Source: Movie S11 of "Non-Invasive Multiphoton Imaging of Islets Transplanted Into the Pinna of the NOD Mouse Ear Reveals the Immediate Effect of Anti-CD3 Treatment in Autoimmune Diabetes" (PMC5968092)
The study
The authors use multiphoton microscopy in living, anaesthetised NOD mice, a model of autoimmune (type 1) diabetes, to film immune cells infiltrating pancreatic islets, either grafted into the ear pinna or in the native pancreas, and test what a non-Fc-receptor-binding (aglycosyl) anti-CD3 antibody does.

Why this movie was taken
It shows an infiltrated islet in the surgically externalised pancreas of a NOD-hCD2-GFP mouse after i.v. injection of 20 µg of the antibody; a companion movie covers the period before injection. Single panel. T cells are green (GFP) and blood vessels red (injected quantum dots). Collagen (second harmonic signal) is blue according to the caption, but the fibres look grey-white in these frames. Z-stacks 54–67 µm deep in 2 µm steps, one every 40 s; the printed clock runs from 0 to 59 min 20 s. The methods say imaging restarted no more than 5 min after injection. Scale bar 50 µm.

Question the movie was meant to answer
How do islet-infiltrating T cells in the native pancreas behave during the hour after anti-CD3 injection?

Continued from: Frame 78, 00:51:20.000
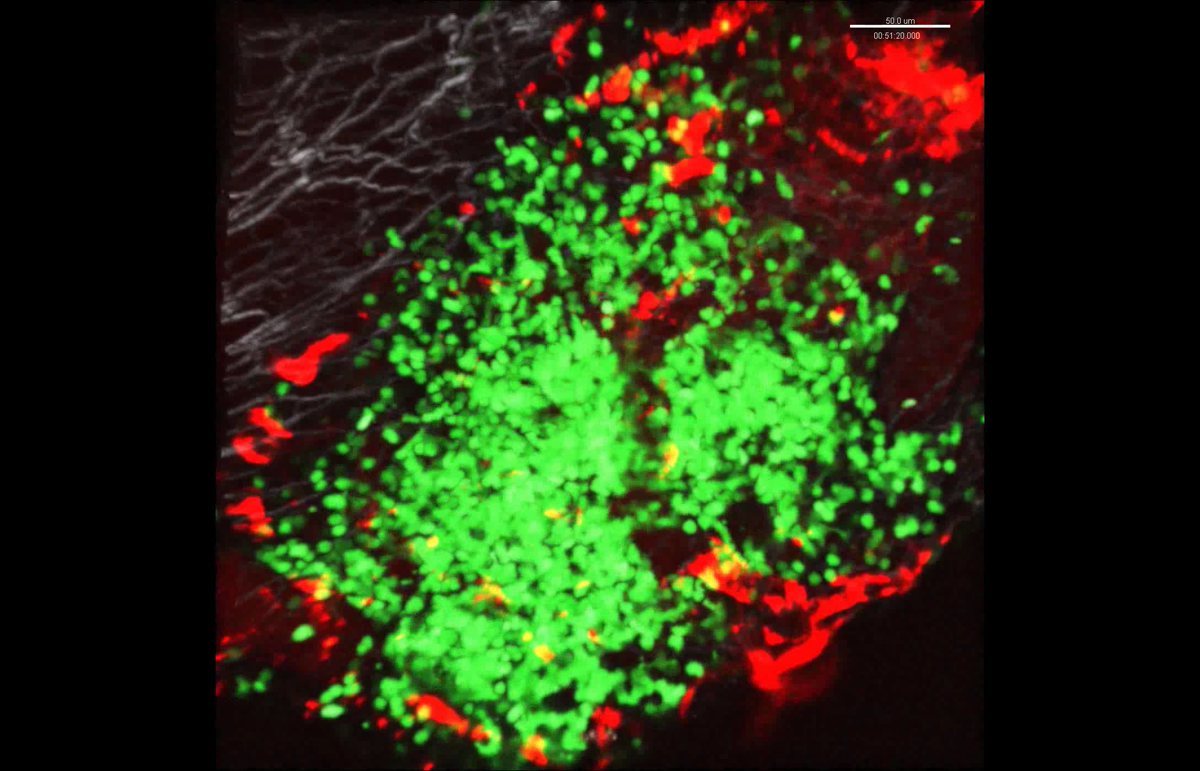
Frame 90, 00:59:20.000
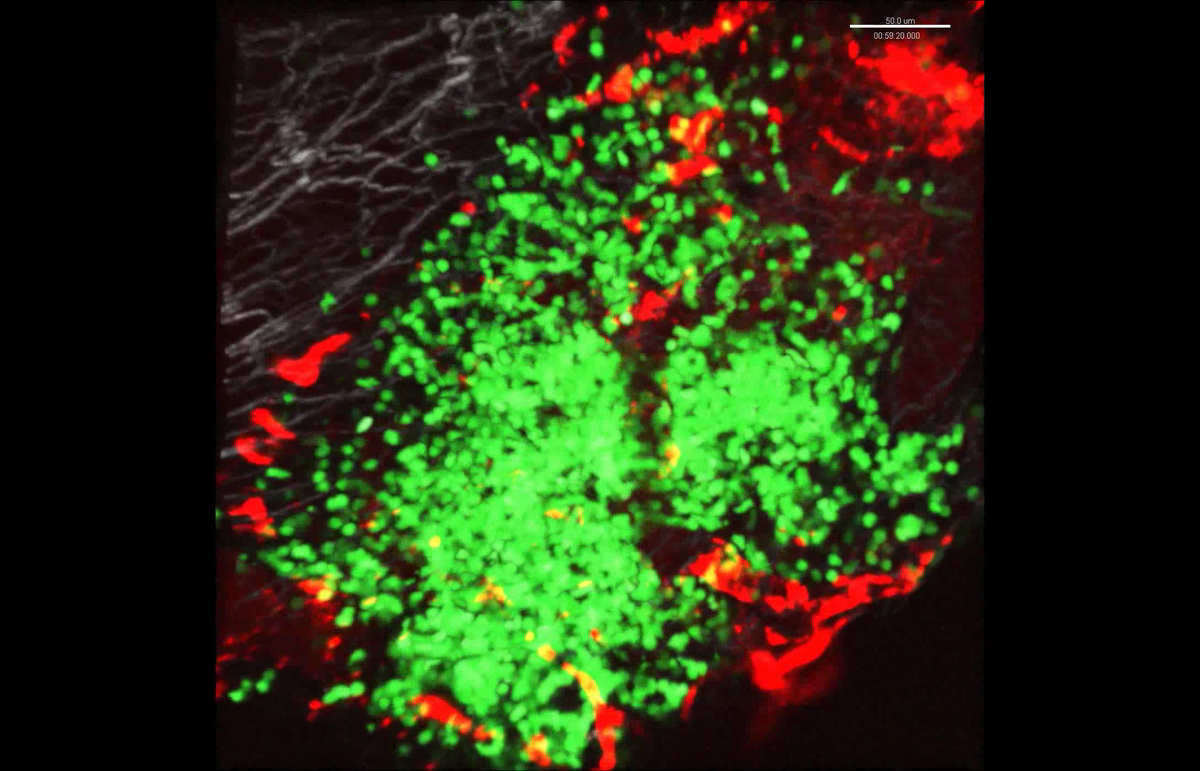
T cells are at their most mobile at the end of the hour: only about 64% of resolved positions hold over two minutes, against 80% before 11 minutes. This movie therefore shows neither a uniform arrest nor visible clearance after anti-CD3. Why motility climbs is not reported here; recovering temperature or oxygen in exposed tissue could do it as well as loosened antigen contacts.

One of the fastest cells crawls along or over a quantum-dot-filled vessel at the collagen side from 52:00 to 54:40 and emerges into the collagen mesh by 55:20. If it is one cell throughout, it covers roughly 50 µm in 5 minutes, about 10 µm/min. It then stops by about 57 minutes but keeps changing shape. The pale round cell beside the central dot patch creeps another 10 µm or so toward it. The pale margin rod, still for about 36 minutes, and the round pair have not moved.

At the base of the larger mass, the quantum-dot strand returns from 53:20, shortens by 56:40 and fills along its length by 58:00. New vessel growth would be far too slow. Because neighbouring landmarks stay put, intermittent filling of an existing capillary is favoured over a change of depth. Brief T cells in the large vessel at 51:20 and 58:00 suggest blood still flows. Both masses persist.

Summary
In this NOD islet, autoreactive hCD2-GFP T cells form two dense masses with looser edges. Such cells typically crawl by actomyosin contraction and slow where their receptors meet antigen; anti-CD3 binds that receptor complex and can signal through it or disturb recognition. The infiltrate kept a mixture of crawling and still cells all hour, but the balance shifted: the share of resolved T-cell positions holding over two minutes fell steadily from about 80% (4–11 min) to 64% (51–59 min), while vessels and collagen stayed equally steady. A file of margin cells loosened by 11:20. A pale flank cell covered about 5.5 µm/min between 15 and 19 min, slowed to about 1.7 µm/min by 35:20, rounded at 37:20 and was gone by 38:00. A pale margin rod arrived by 23:20 and then stayed put. A round pair in sparse tissue held position throughout, even as a nearby cell crawled at 30–33 min. T-cell signal met a quantum-dot spot around 43 min, but this lasted only minutes. One T cell passed along a vessel into the collagen at 52–56 min. Both masses, and the T-cell-poor cleft between them, persisted, with a stable number of resolved cells and no visible mass death or emptying.

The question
Partly. T cells stay in the islet for the hour after anti-CD3, with neither a uniform arrest nor bulk clearance, and become gradually more mobile. The 0, 27:20 and 59:20 frames show the masses persisting; 15–19, 20:40–27:20, 30–33 and 52–57 min show movement and pauses. The rise in motility cannot be credited to the antibody: in the companion movie of the same islet before injection, held positions also fell, from 86% to 73%. The post-injection movie starts calmer than that one ends and finishes more mobile. Warming or reoxygenation of the exposed tissue after each restart could explain both (oxygen limits T-cell speed in tumours and leukaemic marrow, PMC6423744); an antibody effect on top is possible. The two movies also differ in depth. Mostly slow cells are usual in islets: about 3.5 µm/min in another model (PMC5778106). Drift-corrected 3D tracking, an isotype control in the pancreas and recorded tissue temperature are needed.

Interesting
1. The round pair stays about 12 µm apart for the hour while a neighbour moves. The pair may be held by antigen-presenting cells, intrinsically non-motile or in poor health, although one changes outline slightly. The immobility is clear, the cause unknown. Labelling presenting cells, calcium and death would separate these.

2. A few pale cells, which also give signal in the collagen channel, crawl and then stop; one stayed for about 36 min. They could be autofluorescent phagocytes, stressed T cells, a distinct subset or T cells with very bright GFP spilling into other channels; single-scan bodies at the cleft edge, probably in a vessel, are just as pale. I am fairly sure they differ optically, but not of their identity. Spectral imaging with myeloid, regulatory T-cell and viability markers would test this.

3. A quantum-dot strand at the base of the larger mass lights up at about 46:00, vanishes by 47:20, returns from 53:20 and is filled at 58:00–59:20, while its surroundings stay put. Intermittent capillary filling fits best; a small depth shift is the main alternative. I have moderate confidence. Single-scan T cells in the large vessel beside the smaller mass suggest blood kept flowing. An endothelial label, line-scan flow measurement and separate z-planes would decide, and show whether overlapping T cells touch the vessel.

